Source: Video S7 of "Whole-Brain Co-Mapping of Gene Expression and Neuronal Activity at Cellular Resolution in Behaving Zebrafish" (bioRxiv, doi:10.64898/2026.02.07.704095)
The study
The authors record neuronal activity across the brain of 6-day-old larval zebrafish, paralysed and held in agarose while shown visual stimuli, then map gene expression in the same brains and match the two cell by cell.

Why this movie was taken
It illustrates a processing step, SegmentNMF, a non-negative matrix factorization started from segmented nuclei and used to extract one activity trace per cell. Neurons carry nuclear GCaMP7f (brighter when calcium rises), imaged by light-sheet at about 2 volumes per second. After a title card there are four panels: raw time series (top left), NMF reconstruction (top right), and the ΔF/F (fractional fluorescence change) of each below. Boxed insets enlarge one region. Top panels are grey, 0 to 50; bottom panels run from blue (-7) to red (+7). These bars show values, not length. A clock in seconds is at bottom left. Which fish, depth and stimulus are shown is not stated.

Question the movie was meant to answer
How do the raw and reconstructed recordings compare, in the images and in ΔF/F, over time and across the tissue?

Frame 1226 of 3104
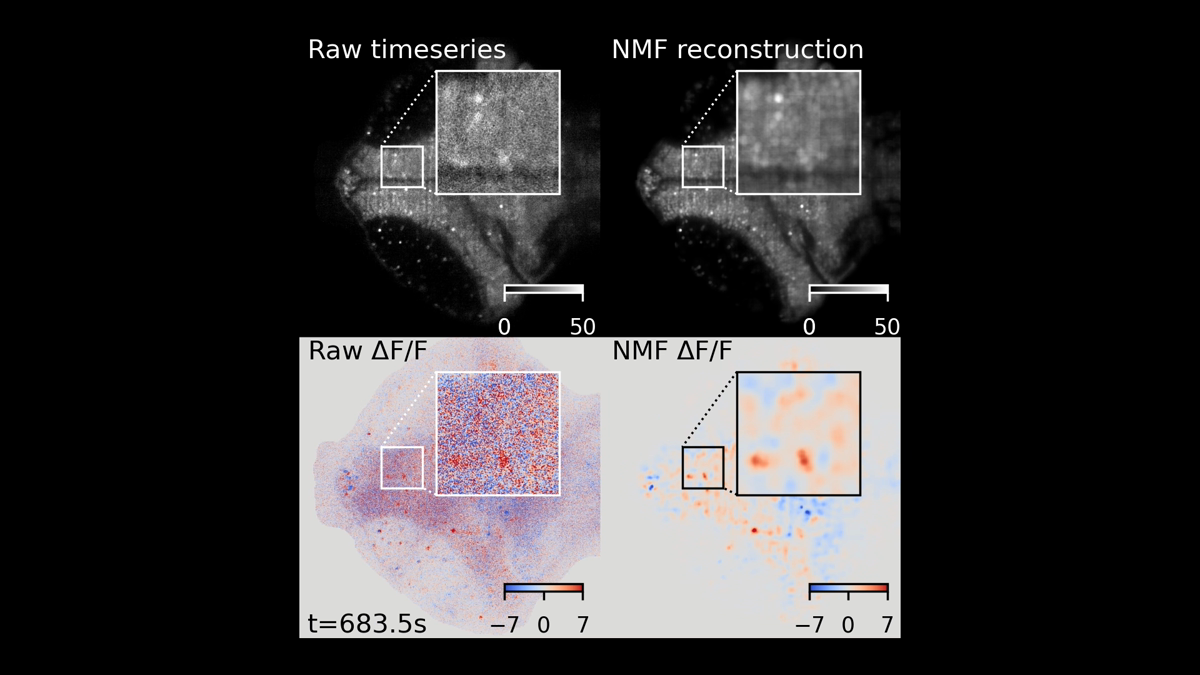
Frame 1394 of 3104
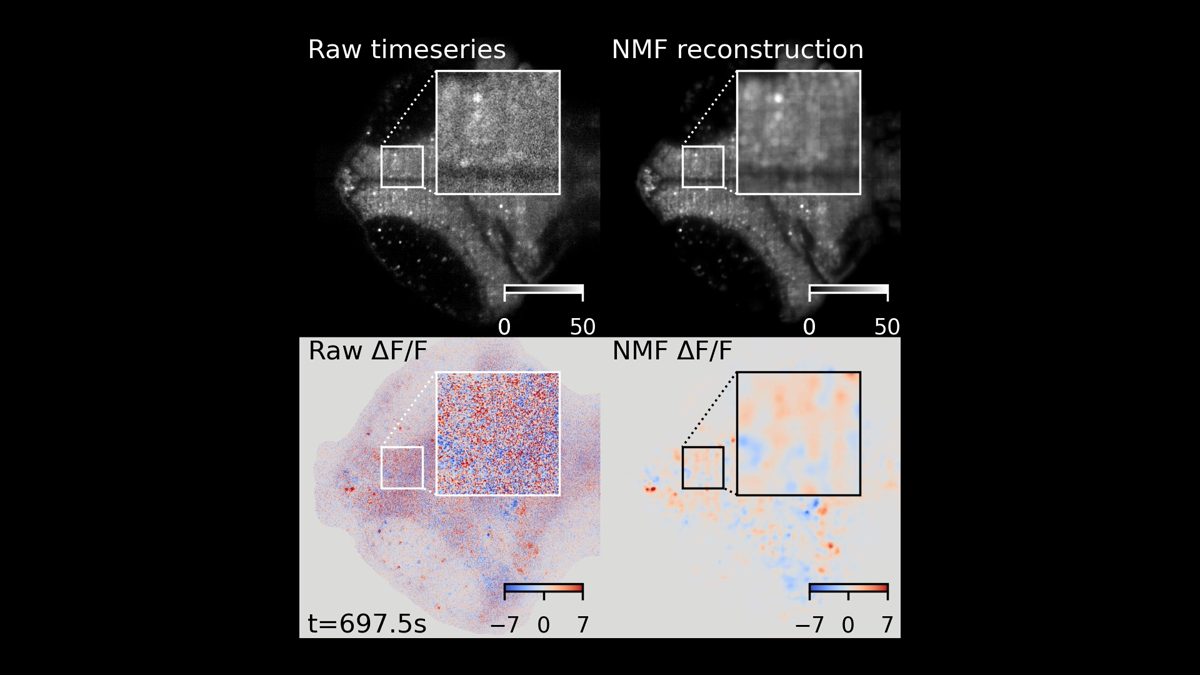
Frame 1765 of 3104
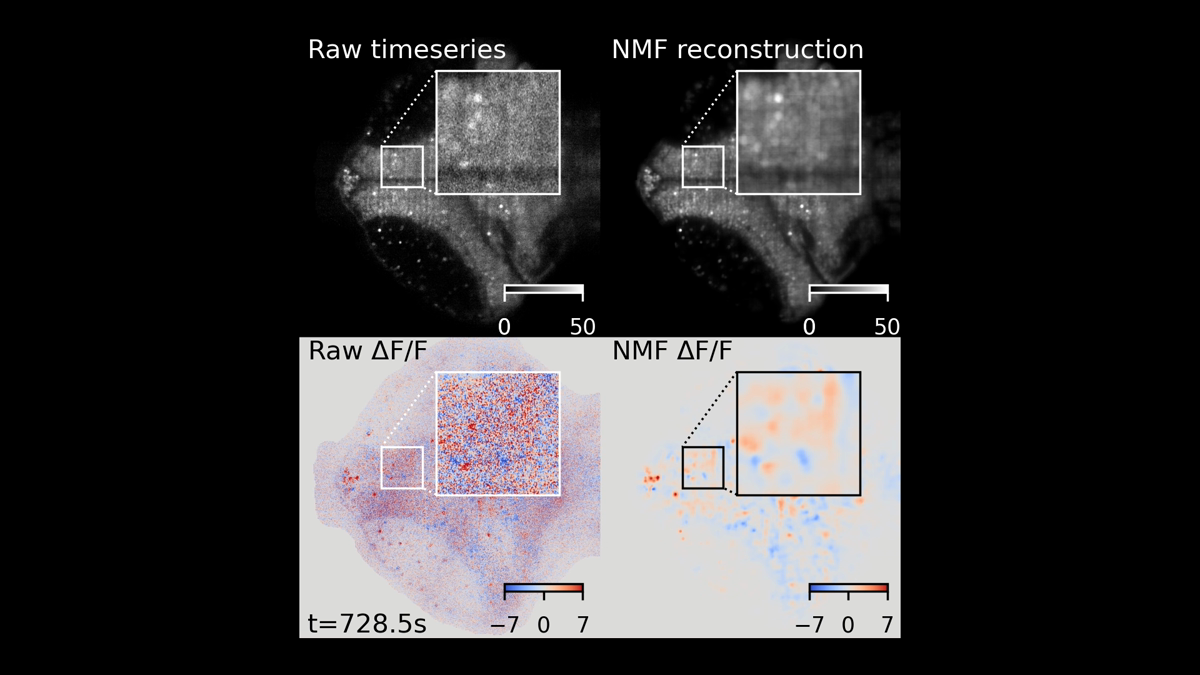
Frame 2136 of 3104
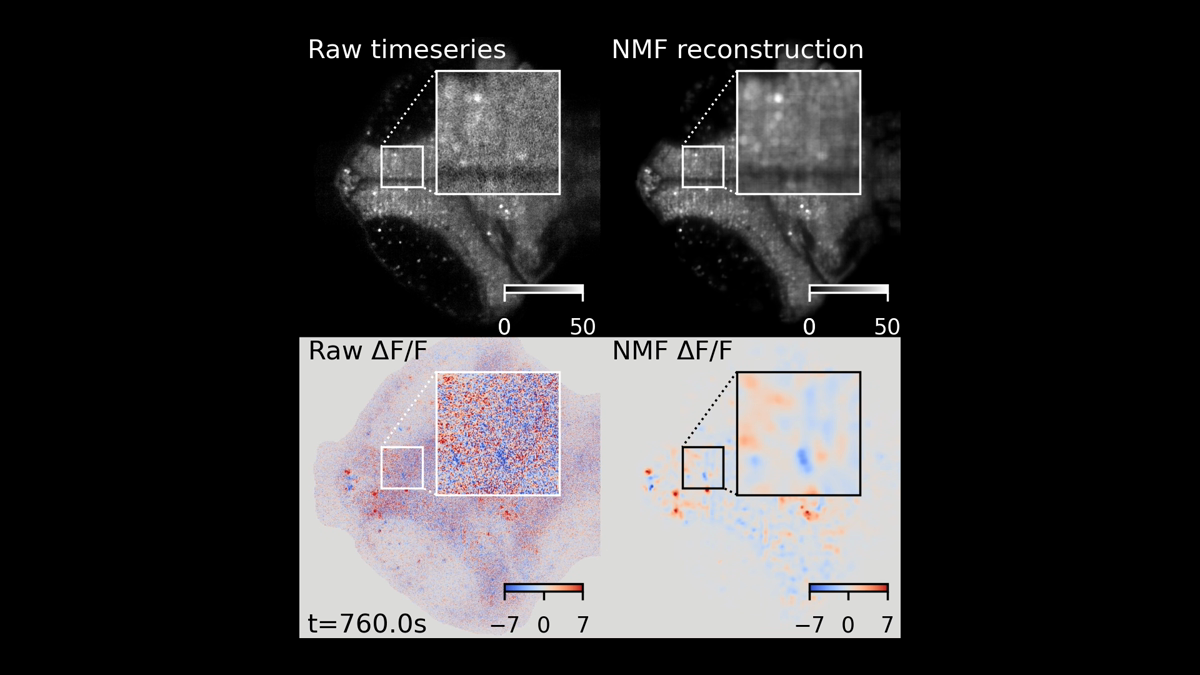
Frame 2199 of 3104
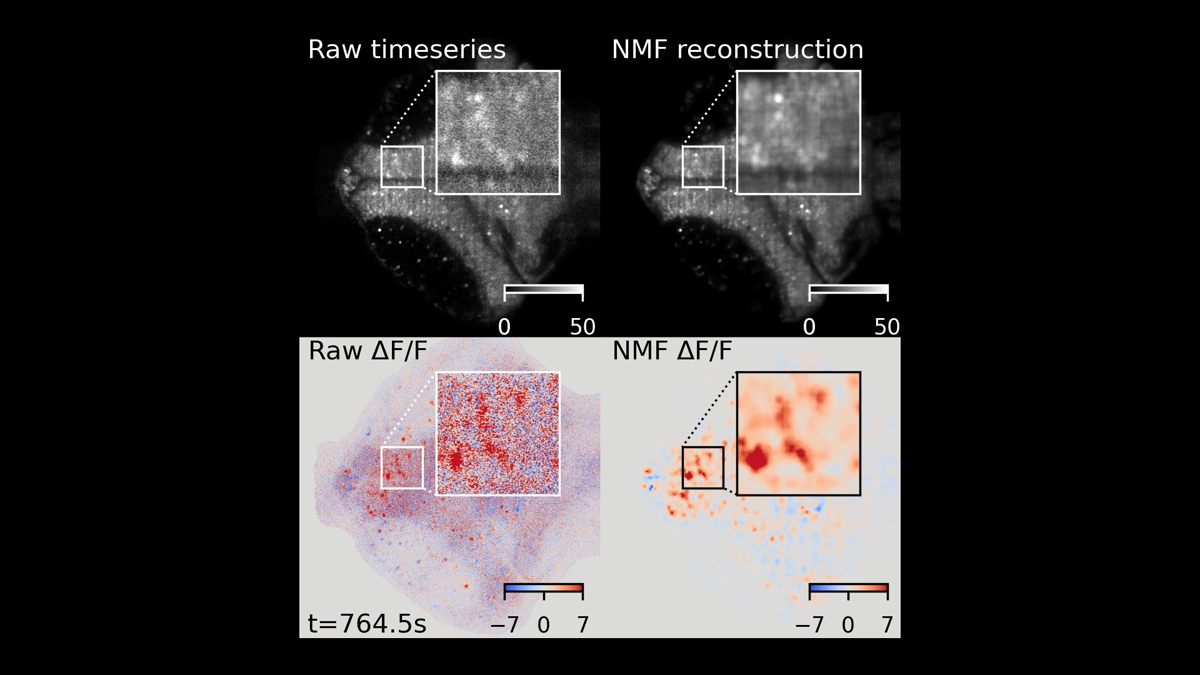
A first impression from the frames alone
Two halves of a cycle: the enlarged midline sites answer four consecutive slots, then stay largely silent for about 80 s while other groups answer. The enlarged midline sites burst at about 627, 643, 662 and 678.5 s, then have no strong collective burst until 764 s. Events elsewhere fall close to the missing ~17 s slots: tip neurons at 695.5-697.5 s, opposite forebrain then posterior cells at 709.5-717 s, tip neurons by 728.5 s, tip and posterior groups at 747-748 s. This suggests two stimulus families (side, direction or type) routed to different populations, rather than eight equivalent responses. The notes list the events but do not propose this split. The stimulus identities are unknown and the slot timing is borrowed from another movie.

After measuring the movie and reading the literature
Forebrain sites favour likely flash and loom slots
In one fish and one image plane, 18 of 43 measured sites at the front of the brain respond more in four consecutive stimulus slots than in the other four (1 of 43 does the reverse), and by the paper's stimulus order those slots are probably flashes and looming discs rather than moving gratings.

Larval zebrafish process whole-field motion, brightness changes and approaching objects through partly separate channels. The first reader suspected that Video S7, shown only to illustrate denoising, contains such a split. What cannot be tested comes first: there is no stimulus log or swim trace, so which stimulus filled each slot, and whether the cells follow vision or behaviour, is inferred.

The movie's frames are shuffled within about two seconds, so I sorted them by the burnt-in clock. The boxed forebrain bursts at about 628, 645, 663 and 680 s, is quiet for 86 s, and bursts again at 766, 784, 801 and 817 s: a complete second run of four that the reader missed. Nuclei elsewhere repeat at 137.0 s. Raw and NMF signals agree; image shift is at most 0.1 pixel.

The paper's session has eight 17 s slots: four gratings, then flashes and looms. Counted from clock zero with the measured cycle, 8 of 8 bursts rise within 1.3 s of a predicted flash or loom. Of 43 forebrain sites, 18 prefer those slots and 1 prefers motion slots; 25 pass neither test. Motion responses are weaker, not absent: one motion slot (0.81) exceeds one loom slot (0.73), and the opposite forebrain gave a sizeable slot-4 response once (1.45) but not the next time (0.45). Its largest event, at 687.5 s, matches no stimulus window.

Cell patterns offer weak support for identity. Slots 5, 7 and 8 resemble one another; slot 6 mostly resembles itself. That fits three dimming stimuli and one brightening one, but the ranges overlap and were not tested. A 60 s clock shift is the main rival.

The proposed complementary population is not established. The opposite forebrain shares the boxed preference (9 sites against 0 of 22). Posterior midline is mixed (4 against 5 of 27). Across 92 sites, 30 prefer slots 5-8 and 8 prefer slots 1-4, with about 5 expected each way. Posterior and tip do rise in slot 4 in both cycles; slots 1-3 occur only once.

The paper reports the split for tectal subtypes. The nearest paper opened, PMC8568047, found pallial, habenular and thalamic cells answering dims and looms but hardly moving edges. Against my reading, PMC4548223 saw no dark-flash response in dorsal telencephalon, and Fig S10 places pallial cells mainly among negatively correlated ones. The result is a largely expected case. What remains is whether neighbouring forebrain cells divide dimming from brightening, and whether their genes differ; the authors' data could test both.

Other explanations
1. CLOCK SHIFTED BY THE 60 s DISCARD: slots would be left loom, forward, backward, rightward. FOR: 120 frames are discarded for dF/F; contrast is still 0.81-0.96 at -60 to -62 s. AGAINST: bursts would start about 8 s after a 3 s stimulus, at closed-loop onset, with no reason for four of eight identical closed-loop periods to count; the slot-6 pattern difference would have no natural meaning. About 10%.

2. AROUSAL OR FICTIVE SWIMMING locked to some slots. FOR: no behaviour trace; the 687.5 s event lies outside a stimulus window. AGAINST: forward motion is the strong swim driver in Fig 5A, yet slot 1 gave 0.13 in the inset (one presentation). Untested; about 20% as a major contributor (can coexist with the best explanation).

3. SPONTANEOUS BURSTS aligned by chance. AGAINST: 137 s repeat, 8 of 8 onsets, slot-specific patterns. About 2%.

4. MOTION, FOCUS OR LIGHT LEAK. AGAINST: shift <=0.1 px; discrete sites decay over about 10 s, beyond the 3 s stimulus. Leak not directly measured (background clipped). About 2%.

5. THE READER'S FULL SPLIT. FOR: slot-4 rise in posterior and tip in 2 of 2 cycles; 5 of 27 posterior midline sites prefer motion. AGAINST: opposite forebrain 9/0 of 22 prefers slots 5-8; posterior midline 4 against 5. About 10% for a clean two-population split.

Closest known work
NEAREST OPENED: PMC8568047 (in part). Larval zebrafish brain-wide imaging; a cluster answering dims and full looms, with very weak responses to moving checkerboard edges, lies in habenulae, thalamus, tectum and pallium. Same: forebrain cells joining dimming and looms. Left as new: gratings and a bright flash compared in the same cells within one repeating cycle, and a possibly different forebrain set for brightening.

PMC4548223 (opened in part): dorsal telencephalon responds to red light flash, with no response to dark flash. Same: luminance response in larval forebrain. Differs: here the putative dark-flash slot is strongest, which goes against that result or against my slot identity; depth and region are unknown.

PMC8850451 (abstract only): loom-sensitive categories across the brain. PMC5670518 (abstract only): light ON and OFF drive anterior thalamus and habenula. PMC10014075, PMC10727501 (abstracts only): dimming and expansion channels; dark-flash classes.

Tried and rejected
- File frame order as time: rejected, shuffled by up to 2 s.
- Exact 136 s cycle from clock zero: family right, but bursts lag by about 4-7 s. The 137.3 s cycle, taken from this movie's repeat, removes the lag.
- Mean response per slot: carries decay from the preceding slot; peak minus pre-slot baseline used.
- Opposite forebrain as motion family: rejected (9/0 of 22). Tip: unsupported, n=5 and only slots 6-7 high.
- Timing from Video S8: rejected, disagrees with Fig 3.
- Light leak from the dark background: uninformative, clipped at 0.

